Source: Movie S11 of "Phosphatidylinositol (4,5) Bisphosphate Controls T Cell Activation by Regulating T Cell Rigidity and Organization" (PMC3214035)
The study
The authors change the generation or accessibility of the membrane lipid PIP2 in primary mouse T cells and examine how this affects T cell activation by antigen presenting cells (APCs), including cell shape, actin and signalling.

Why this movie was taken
It is the PIP2 blockade condition in a set on actin. An in vitro primed T cell from a 5C.C7 TCR transgenic mouse, retrovirally expressing actin-GFP, was pretreated with 5 µM tat PLCδ PH, a cell-entering protein domain that binds PIP2. It meets a CH27 B cell lymphoma APC with 10 µM MCC agonist peptide at 37°C. The paper describes DIC on top and a top-down maximum projection of 3D actin-GFP fluorescence below (false colour, blue low to red high; 21 planes, 1 µm apart). The two frames checked appear to show only the grey DIC view, so whether the fluorescence panel is in this file is unsure. Frames are 20 s apart, 46 in all (about 15 min); no clock or scale bar is visible.

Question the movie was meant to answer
When PIP2 is blocked, how do T cell shape and actin distribution behave before, during and after contact with an APC?

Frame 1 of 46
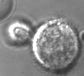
The small cell is probably the primed 5C.C7 T cell, and its large, granular neighbour is the CH27 B cell that presents MCC peptide on MHC class II (I-Ek). In untreated T cells, engagement of the TCR by this peptide triggers calcium signalling and rapid actin assembly at the contact. The T cell then spreads against the APC within a minute or two, forming a broad, flat interface. PIP2 in the plasma membrane supports several of these steps: PLCγ cleaves it to IP3 and DAG, PI3K converts it to PIP3, and it regulates WASP-family proteins, cofilin and the ERM proteins that tie cortical actin to the membrane. Here the tat PLCδ PH domain should occupy PIP2 and keep those partners away, testing whether shape and actin control depend on access to the lipid.

At this moment the T cell lies beside the APC without a mature interface. Its body is compact and slightly drawn out, narrowing toward the B cell, and a narrow zone still separates the two main cell bodies. A thin process could already bridge that zone, but shading at the DIC edges makes touch hard to judge. The APC stays round, with small irregular surface projections along one side. The view is DIC only, so it reports cell shape but not where actin-GFP sits.

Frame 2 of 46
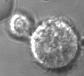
The T cell has changed shape and pivoted within 20 s without spreading on the APC. Its drawn-out body has become rounder and fuller, and most of it has swung sideways around the B cell. Its near end now tapers to a small point that appears to touch the APC surface, which strengthens the earlier hint of a thin bridging process. The rest of the facing membranes remain apart, so the T cell seems held by a narrow attachment rather than a broad interface.

Remodelling this fast probably reflects actomyosin activity in the cortex, so the treated cell still seems able to change shape. Passive rolling around a tether, or a slight focus change, could explain part of it. A rounded bulge on the side of the T cell facing the APC may be a protrusion or bleb, but DIC shading could mimic it. It is too early to attribute the lack of spreading to PIP2 blockade, since coupling may only just be starting.

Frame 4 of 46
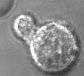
The T cell has converted its narrow attachment into a broad contact with the APC, so this dose of PIP2 blockade does not prevent initial coupling or front extension. Within 20 s the cell lengthened toward the B cell and its leading end widened against the APC surface, closing most of the gap. Over the next 20 s the body became shorter and fuller while the front stayed engaged. A cleft now separates the membranes along one flank, so the broadest part of the contact may already have narrowed slightly.

Actin-driven protrusion, with integrin and TCR engagement holding the front, probably produced this, and cortical contraction may then have shortened the body. The lack of spreading noted earlier therefore reflected timing. The APC rim is interrupted at the contact, perhaps because the T cell front indents or overlies it; DIC cannot separate these. Any PIP2-dependent defect may instead concern how well the interface is maintained.

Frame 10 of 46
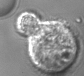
The T cell has consolidated its attachment into a broad, sustained interface over these two minutes, so the slight narrowing suspected earlier did not lead to detachment. Within the first minute its front filled out and pressed into the APC, whose edge became concave around it. The flank cleft then closed, and the T cell rounded up while staying seated in this pocket. By the end the APC's margin runs almost straight to the T cell's shoulder, so the B cell has deformed too.

Actin assembly at the T cell front probably drove the pushing, with LFA-1–ICAM-1 adhesion and TCR engagement holding the membranes together. The B cell may also be spreading along the T cell, and partial overlap could exaggerate the indentation. Partial PIP2 blockade evidently leaves enough cytoskeletal function for close coupling here, though DIC cannot show whether actin accumulates normally.

A dark body that lay free in the medium beside the APC at the start, and overlapped its far rim by 0:40, now lies inside its outline. It is therefore probably a particle stuck to the B cell surface, or possibly one being engulfed, rather than a vacuole the cell has made.

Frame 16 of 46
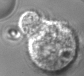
The T cell has held its coupling for another two minutes and flattened against the B cell, so blocking PIP2 has not made this interface collapse. Its APC-facing side broadened, turning the rounded body into more of a dome, and over the first minute the boundary straightened from a pocket into an oblique, nearly flat line. The contact now reaches almost the cell's full width, while the opposite pole stays smooth and rounded, with no obvious uropod.

Continued adhesion and cortical actin remodelling probably maintain this shape. A cortex softened by weaker ERM-membrane linkage could also help the T cell conform to its partner, but untreated T cells flatten too, so shape alone cannot separate these, and DIC does not reveal actin-GFP.

The B cell's upper flank, earlier pulled straight to the T cell's shoulder, is again irregular with surface projections. The dark body within its outline has kept its place and gained a clearer rim. Having arrived from the medium, it is most likely a particle held on the B cell surface, although uptake into a phagosome cannot be excluded in DIC.

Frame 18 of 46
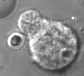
The T cell now seems to be pushing into or over the B cell again, so the flat interface of the last note was a stage in ongoing remodelling rather than a settled endpoint. In the first 20 s the oblique boundary bowed into a shallow pocket around the T cell front. Over the next 20 s that boundary faded, and the T cell's lower flank straightened and now slopes almost continuously into the B cell's side.

Renewed actin-driven protrusion, with adhesion holding the membranes together, could do this, and the B cell's own cortex may be yielding or spreading along the T cell. The lost boundary need not mean deeper penetration, since tilting of the interface or a small focus change would also blur it in DIC; nothing here suggests fusion. Coupling clearly persists, but this shape instability could equally be normal synapse dynamics or weaker cortical control under PIP2 blockade.

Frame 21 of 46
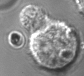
The T cell has pulled back from the B cell without letting go. The blurred boundary of the last note persisted for about 20 s. Over the next 20 s the T cell body moved outward and widened, and the APC's edge reappeared as a clear oblique line beneath it. The contact still spans much of the T cell's width, but the lower flank now tapers toward it, leaving a notch beside the APC.

The reappearing boundary argues against lasting deep penetration: any renewed push was brief, or the cells mainly overlapped and have now tilted apart. Cortical contraction in the T cell, or recoil of the indented B cell, could drive the withdrawal while integrin and TCR bonds keep the membranes together. Adhesion therefore survives PIP2 blockade as shape fluctuates, though DIC cannot show whether actin at the interface has weakened.

A dark rounded body has appeared on the APC's far shoulder within a single interval and persisted. Particles are drifting through the medium on that side, so it is more likely one that has stuck to the B cell than a bleb.

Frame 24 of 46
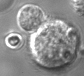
The T cell is now rounding into a near-sphere while still attached to the B cell, and its centre has hardly moved any farther away, so this is a change of shape more than continued withdrawal. For the first 20 s it kept its drawn-in lower flank. That flank then curled into a rounded end, and by the current frame the taper toward the APC has gone. The notch beside the contact has sharpened, so the interface seems narrower than in the dome stage, and the B cell's border no longer yields broadly around it. Small irregular projections still fill the upper corner between the cells.

Cortical tension probably now outweighs the adhesion and actin pushing that kept the front spread. Limited PIP2 access could favour this by weakening actin assembly or talin-supported LFA-1 adhesion. However, partial retraction and rounding is also the described stabilisation stage of normal T cell–B cell encounters (PMC4549951). Focus changed too, as unrelated structures altered, so the crisp, smooth T cell rim is weak evidence for a changed cortex, and part of the fuller outline may come from focus. The outline supports rounding, not detachment.

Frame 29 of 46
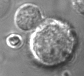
The T cell has stopped rounding away and is holding its contact with the B cell, so the relaxation in the last note has not led to detachment. For about 40 s it stayed nearly spherical against a clear, steep APC border. A smoother zone then became visible between its granular body and the APC, bounded by a curved inner edge, and persisted as the body shifted slightly outward. In the last frame this zone seems to join the B cell in a broad, short neck, but the whole image dims just then, so the neck may be a focus or illumination effect.

The curved edge could mark the nucleus, with a cap of cytoplasm facing the APC. Actin-rich cortex usually excludes organelles, so a renewed protrusive front is also possible, or contraction may have drawn the cell contents back while integrin and TCR bonds held the membrane. The tilted cells may simply overlap here, and DIC cannot decide. Adhesion thus outlasts the loss of full flattening under PIP2 blockade.

In the B cell, a dark spot deep inside the outline appeared and has persisted, though focus shifts may have revealed it. The body on its shoulder remains, and the adhering particle near the far rim has moved out toward the margin.

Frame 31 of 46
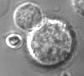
The T cell stays attached but is nearly spherical again, and the neck has gone: a distinct APC border is back beneath the T cell, so there was no lasting renewed flattening. The smoother zone inside the T cell has not gone with it. It is still visible facing the APC, bounded by the same curved inner edge, which favours an arrangement of the cell contents, perhaps nucleus behind and cytoplasm in front, over a brief protrusion. A narrow strip of small, bumpy profiles lies between the two cells, most obvious at the upper corner.

These bumps are probably membrane folds or microvilli, from either cell, trapped as the taut T cell rounds up against its partner. That fits a ruffled, still adherent contact better than a smoothly spread one. The cells also moved slightly closer together, so the contact is not loosening. DIC cannot tell whether PIP2 blockade has reduced actin here.

The B cell edged toward the T cell's lower flank. The particle on its shoulder and the one near its far rim now both sit at its margin, so the cell may have rolled slightly or drawn in that edge, although focus could add to this.

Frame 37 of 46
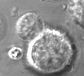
The T cell keeps its hold on the B cell for another two minutes without spreading further, so the coupling is stable while the cell stays rounded. Over the first 40 s the bumpy strip between the cells largely disappeared. The APC's border then formed a straight, oblique face against the T cell, ending in an angular corner near the T cell's lower flank, and the contact kept about the same width.

The trapped folds were probably smoothed or retracted as the membranes came closer together, with the B cell's cortex flattening locally, though a focus change could also hide them. Integrin and TCR bonds probably balance cortical tension here. PIP2 blockade thus spares adhesion after the early flattening has relaxed.

In the last 20 s the whole field shifted and focus changed, so the cells' displacement and the T cell's coarser texture and paler flank are weak evidence for migration or a new protrusion. The particle that lay near the APC's far rim was at the margin through this interval and is now at its outer edge, which supports a body carried on the cell surface rather than a vacuole within it.

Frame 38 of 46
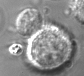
The T cell keeps its rounded shape and its hold on the B cell through another 20 s, with no real change in the coupling. Both cells and the neighbouring debris moved together again, so the displacement is field drift rather than migration. The T cell's pale flank has shrunk to a smoother, rounder outline, which weakens the case for a new protrusion there.

At the upper corner of the contact, the B cell border now shows a fringe of fine, finger-like projections, probably microvilli or filopodia. A thin line, already faintly visible, runs up beside the T cell's flank. It follows that flank closely, so it is most likely the T cell's own out-of-focus edge rather than a filopodium or retraction fibre. The folds I thought had been smoothed or retracted may therefore partly have been hidden by focus.

The B cell keeps its angular corner beside the T cell's lower flank, perhaps because adhesion still pulls on its membrane there. Under PIP2 blockade, attachment remains stable without renewed flattening.

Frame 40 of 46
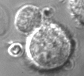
The T cell keeps its rounded shape and its hold on the B cell for another 40 s, while the B cell's membrane now reaches up along its flank. In the first 20 s the fringe at the upper corner of the contact became a granular wedge tapering onto the T cell. It has persisted, giving the B cell a slightly peaked outline. Adhesion probably draws out the B cell's microvilli and cortex here, or the B cell is spreading actively. Focus changed too, so part of the wedge may simply have become visible. The thin line beside the T cell's flank has merged with the T cell's now focused rim, as expected if it was that cell's edge.

A small round body now sits beside the T cell's upper flank. It was faint at the start and absent 20 s later, so a particle moving through the medium is more likely than a new bleb.

A small nodule also bridges the lower notch, perhaps a membrane fold held between the cells. Attachment under PIP2 blockade thus remains stable, without renewed T cell flattening.

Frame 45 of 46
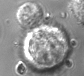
The T cell remains attached as a rounded cell, and over these 100 s it has not clearly moved away from the B cell. What changed is the edge of the contact: the B cell's peaked wedge flattened within about 40 s, returning that side to a rounder outline, and the small nodule in the lower notch was gone 20 s later. Cortical tension in the B cell probably drew these membrane extensions back as adhesion at the margin of the contact weakened, while the central attachment held. In the last 20 s a hazy, finely streaked zone fills the space between the cells. It could hold stretched microvilli or folds, but focus has shifted and the T cell's outline looks smaller for the same reason, so the true contact width is uncertain and detachment is not shown.

A small dark body in the upper corner shifts by up to about a third of a T cell diameter between frames, and similar bodies drift nearby, so these are probably loose particles rather than a tethered vesicle. The two particles on the B cell's outer flank, one from its shoulder and one from near its far rim, now stand out clear of its margin and stay attached.

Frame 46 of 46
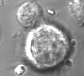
The T cell ends the movie still paired with the B cell, as a rounded cell on a ruffled contact. In these last 20 s the two cells sit about 4% of a T cell diameter farther apart, a step so small that a rolling movement or the focus change could account for it. The hazy, streaked zone between them persists, and a short wisp, probably microvilli or a membrane fold, reaches from the B cell toward the T cell at the upper corner. The B cell's contents and its free flank below the T cell shifted slightly away.

A small, rod-like body now lies farther out from the upper corner, as expected of a loose particle in the medium.

Over about 15 min, this PIP2-blocked cell coupled and flattened, then relaxed into a rounded but adherent state. Weaker actin support at the interface could explain that, but the untreated actin-GFP pair of the same study (Movie S8) also rounds up soon after coupling and later narrows its contact. Rounding is therefore not by itself a sign of PIP2 blockade, and DIC shows no actin-GFP to test the difference.

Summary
T cell coupling to an APC balances actin-driven protrusion and LFA-1/TCR adhesion, which spread the T cell, against cortical tension, which rounds it. PIP2 normally supports protrusion, signalling and membrane–cortex attachment. This T cell, pretreated with tat PLCδ PH, began compact beside the B cell (0:00) and reached it through a narrow tip by 0:20. By 1:00 its front had widened into a broad contact, and by 3:00 it sat in a pocket in the APC. At 5:00 it was dome-shaped against an almost flat interface. It then pulled back (6:40) and rounded (7:40) without letting go. An apparent neck at 9:20 coincided with a dimmer image and was probably not a new protrusion; the cell was round again by 10:00. It stayed attached to the end. From 14:40 the contact looked ruffled and hazy, but the cells separated by only a few percent of a T cell diameter, and focus was changing. The B cell also took part, with indentation, corners and fine projections at its border.

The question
The movie answers it partly for shape and not at all for actin, because only DIC is visible. Before contact, there is almost no record, since the cells are already adjacent in frame 1. During contact, the PIP2-blocked T cell coupled and spread (frames 4–16), then relaxed into a rounded, still adherent cell (frames 21–31), staying so to frame 46. After contact cannot be judged, because no detachment is seen. The partial blockade therefore did not prevent coupling here, and full flattening was not maintained. Neither outcome is specific to the treatment. In the untreated actin-GFP pair (Movie S8) the T cell also rounds against its APC, within about six frames of coupling, and its contact later narrows; partial retraction and rounding is a described stage of normal T cell–B cell encounters (PMC4549951). What differs is the start: the untreated cell arrives elongated and has a broad contact one frame later, whereas this one begins with a narrow tip and indents the APC. With one pair each, that is only a lead.

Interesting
First, the T cell pressed a distinct pocket into the B cell (frames 6–8), while the untreated pair in Movie S8 had a nearly flat interface by its frame 4. A cortex altered by PIP2 blockade might change how the two cells deform each other. Sequestering PIP2 lowers membrane–cytoskeleton adhesion in fibroblasts but not in aortic endothelial cells (PMC3498650), so the direction in T cells is not obvious. Confidence is low, because one pair of each was compared and the cells may overlap. Measuring indentation in many pairs, with cortical stiffness of treated T cells, would test this.

Second, a smoother zone with a curved inner edge faces the APC inside the rounded T cell (frames 27, 28 and 31). It could be cytoplasm in front of an indented nucleus, perhaps housing a polarised centrosome, or an overlap of the two cells. Confidence is low. Nuclear and centrosome labels would separate these.

Third, two dark bodies on the B cell look like vacuoles or blebs for much of the movie but are probably adhering particles. One is outside the cell in frames 1 and 2, lies within its outline by frame 5 and stands on its outer flank by frame 40; the other appears abruptly in frame 19. Confidence is moderate for the first and lower for the second. A volume stack with a membrane dye would show whether they are ever engulfed. The T cell's apparent enlargement (frames 2 to 24) is less secure, since its outline shrank again in the last frames as focus shifted.

